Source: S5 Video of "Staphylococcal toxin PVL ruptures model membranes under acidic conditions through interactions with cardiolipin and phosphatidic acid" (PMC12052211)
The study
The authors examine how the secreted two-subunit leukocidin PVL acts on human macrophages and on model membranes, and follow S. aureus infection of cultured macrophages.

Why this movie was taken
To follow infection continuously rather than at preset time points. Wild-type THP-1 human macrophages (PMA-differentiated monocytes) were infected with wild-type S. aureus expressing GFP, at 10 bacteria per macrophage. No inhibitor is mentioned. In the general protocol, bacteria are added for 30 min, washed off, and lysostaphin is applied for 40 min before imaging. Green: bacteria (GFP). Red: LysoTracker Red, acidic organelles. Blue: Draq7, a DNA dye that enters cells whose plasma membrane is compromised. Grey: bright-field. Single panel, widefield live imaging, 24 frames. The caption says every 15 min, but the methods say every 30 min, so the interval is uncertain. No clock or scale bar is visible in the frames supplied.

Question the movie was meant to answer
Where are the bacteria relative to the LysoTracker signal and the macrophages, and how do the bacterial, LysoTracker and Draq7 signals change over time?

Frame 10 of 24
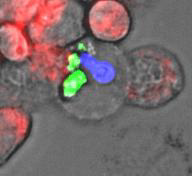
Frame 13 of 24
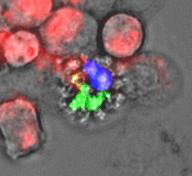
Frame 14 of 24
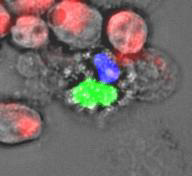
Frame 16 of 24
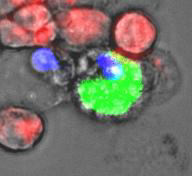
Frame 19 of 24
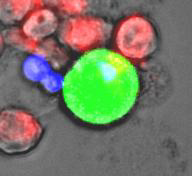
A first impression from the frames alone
A scavenging neighbour loses acidity one frame after surrounding corpse-derived GFP, without a visible bacterial mass of its own. Seen: this cell's LysoTracker abuts the corpse in frames 11-12, then surrounds a small GFP focus in ring-like structures at frame 13. Nearly all its acidic signal is gone at frame 14, and Draq7 enters at 15-16. No GFP mass is seen in its body. Known: PVL binds C5a receptors from outside, and ingested S. aureus can damage phagosomes. Inference: eating toxin-coated debris or released bacteria could carry the toxin straight into lysosomes, so scavenging itself may spread death. Toxin diffusing from the corpse is the main alternative. One event only.

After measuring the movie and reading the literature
Neighbour of burst macrophage loses acidity, then dies
In one filmed case, a macrophage overlapping a dead, bacteria-filled one lost its acidic staining within one frame and then died, but whether it had eaten anything from the corpse cannot be seen.

This rests on one event in one movie, and the tests that would show eating (depth, uptake block, many pairs) could not be run.

A macrophage full of green S. aureus loses its acidic staining at frame 8 and takes up Draq7 at frame 9. A second macrophage lies against its left side. The first reader proposed that this neighbour scavenges the corpse and is killed by what it eats.

The neighbour's death is seen. Its LysoTracker signal falls from 39.8 to 1.5 between frames 13 and 14 and stays low through frames 15-16; Draq7 enters at frame 15. Of three measured cells touching the corpse, it is the only one with an abrupt loss at that step. Fig 5 shows the same field with labels that fit 10 min per frame.

The eating is not seen clearly. The yellow focus in red rings at frame 13 is a few pixels, lasts one frame and lies within the corpse's outline. Red and green already meet at frames 10-11, the latter out of focus, so overlap would look alike. Nor was the neighbour shown free of bacteria: visible bacteria are mostly grey in frames 22-24, and bright granules, bacteria or debris, lie beside it in frames 14-16.

Scavenging is not needed for the sequence. With PVL alone, acid loss preceded Draq7 in 11 of 13 scored cells and coincided in 2. That comparison is weak: untreated S1 gave no deaths to score, and its red area fell threefold without death. In S10, cells die within spreading bacteria; 90 of 102 early new deaths had bacterial signal close by, which suits uptake as well as toxin. Deaths cluster near earlier deaths in S6 but also in S7 without PVL, so PVL is not implicated.

The right-hand macrophage touches the corpse from frame 9 without clear Draq7 until about frame 24, which argues against simple diffusion. But its own red fell between frames 11 and 12 and it later looks pale, so it is a poor control.

The source paper describes only the first cell; the second nucleus appears uncommented in Fig 5. Nearest known is serial killing of macrophages that ingest dead infected ones, in M. tuberculosis. Six searches of open papers found no S. aureus and PVL equivalent.

My commitment, by judgement: local toxin or bacterial damage without scavenging about 60%, scavenging about 20%, independent infection about 15%, other about 5%. The mechanism is untested.

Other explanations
(1) Scavenging delivers toxin or bacteria to lysosomes (first reader), about 20%. For: red rings around a yellow focus one frame earlier; only this 1 of 3 contacting cells then lost its signal abruptly. Against: one frame, inside the corpse footprint, no depth information, n = 1, and PVL alone suffices for the sequence. (2) Independent infection with dim or out-of-focus bacteria, about 15%. For: culture infected at 10 per cell; bacteria can appear grey here; granules beside the cell in frames 14-16. Against: no green focus of its own in frames 1-9 (maximum green excess 7-14), with poor detection limit. (3) Imaging artefact or unrelated causes, about 5%. For: red fluctuates from frame to frame and frame 11 is defocused. Against: the loss lasts and Draq7 follows. Separately, the chance that the apparent engulfment is only overlap is about 50%, by judgement.

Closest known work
Nearest opened: PMC5319838 (Mahamed 2017, passages read): live imaging shows human macrophages taking up dead M. tuberculosis-infected macrophages and dying in turn, and acidification lost on cell death. Same: proposed serial killing by corpse uptake. Different: organism, bacterial clump load rather than leukocidin, and uptake demonstrated. What would be left as new: the same in S. aureus, with lysosome failure before death; this movie does not establish it. PMC12052211 (source, passages read): same acid-loss-then-Draq7 order with purified PVL and in the first infected cell; no scavenging neighbour. PMC5491559 (review passages read) cites Greenlee-Wacker 2014: S. aureus-laden neutrophils resist uptake by macrophages; different corpse and opposite direction; the original was not opened. PMC9947526 (passage read): general discussion of infected-corpse uptake. Abstract openings only: PMC5064327 (alpha toxin impairs efferocytosis), PMC4466499 (LukAB kills monocytes via NLRP3/ASC when extracellular).

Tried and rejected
Global dimming as the cause: rejected, other cells keep red and the second cell stays dark. Earlier decline in the second cell: not claimed, because its boxes in frames 1-10 include neighbours' red. Texture test for hidden bacteria in the second cell: uninformative (about 12-18 throughout, normal cytoplasm is textured), though it detects free bacteria. Clustering: new deaths near old ones, medians 17-35 px against random 52-95 in S6 frames 2-7, and 11-37 against 61-92 in S7 without PVL; nuclear drift and flicker inflate it and the null is textured tissue, so it gives no PVL dependence. Later it vanishes or reverses (S6 frame 13: 21.4 against 20.4). S10 shows no clustering at frame 4 (98.8 against 80.6). Bacteria near new deaths in S10 is above chance early (0.67-1.0 against 0.41-0.58) but not in frames 10-11 (0.71 against 0.73-0.81). S2 lag used fixed positions without tracking and S1 offered 0 deaths, so the order has no internal control. Right-hand neighbour as a control: one cell, faint, pale from about frame 14, red falling at frames 11-12. A third Draq7 nucleus appears up and left at frames 20-21, beside the second corpse; not analysed further.

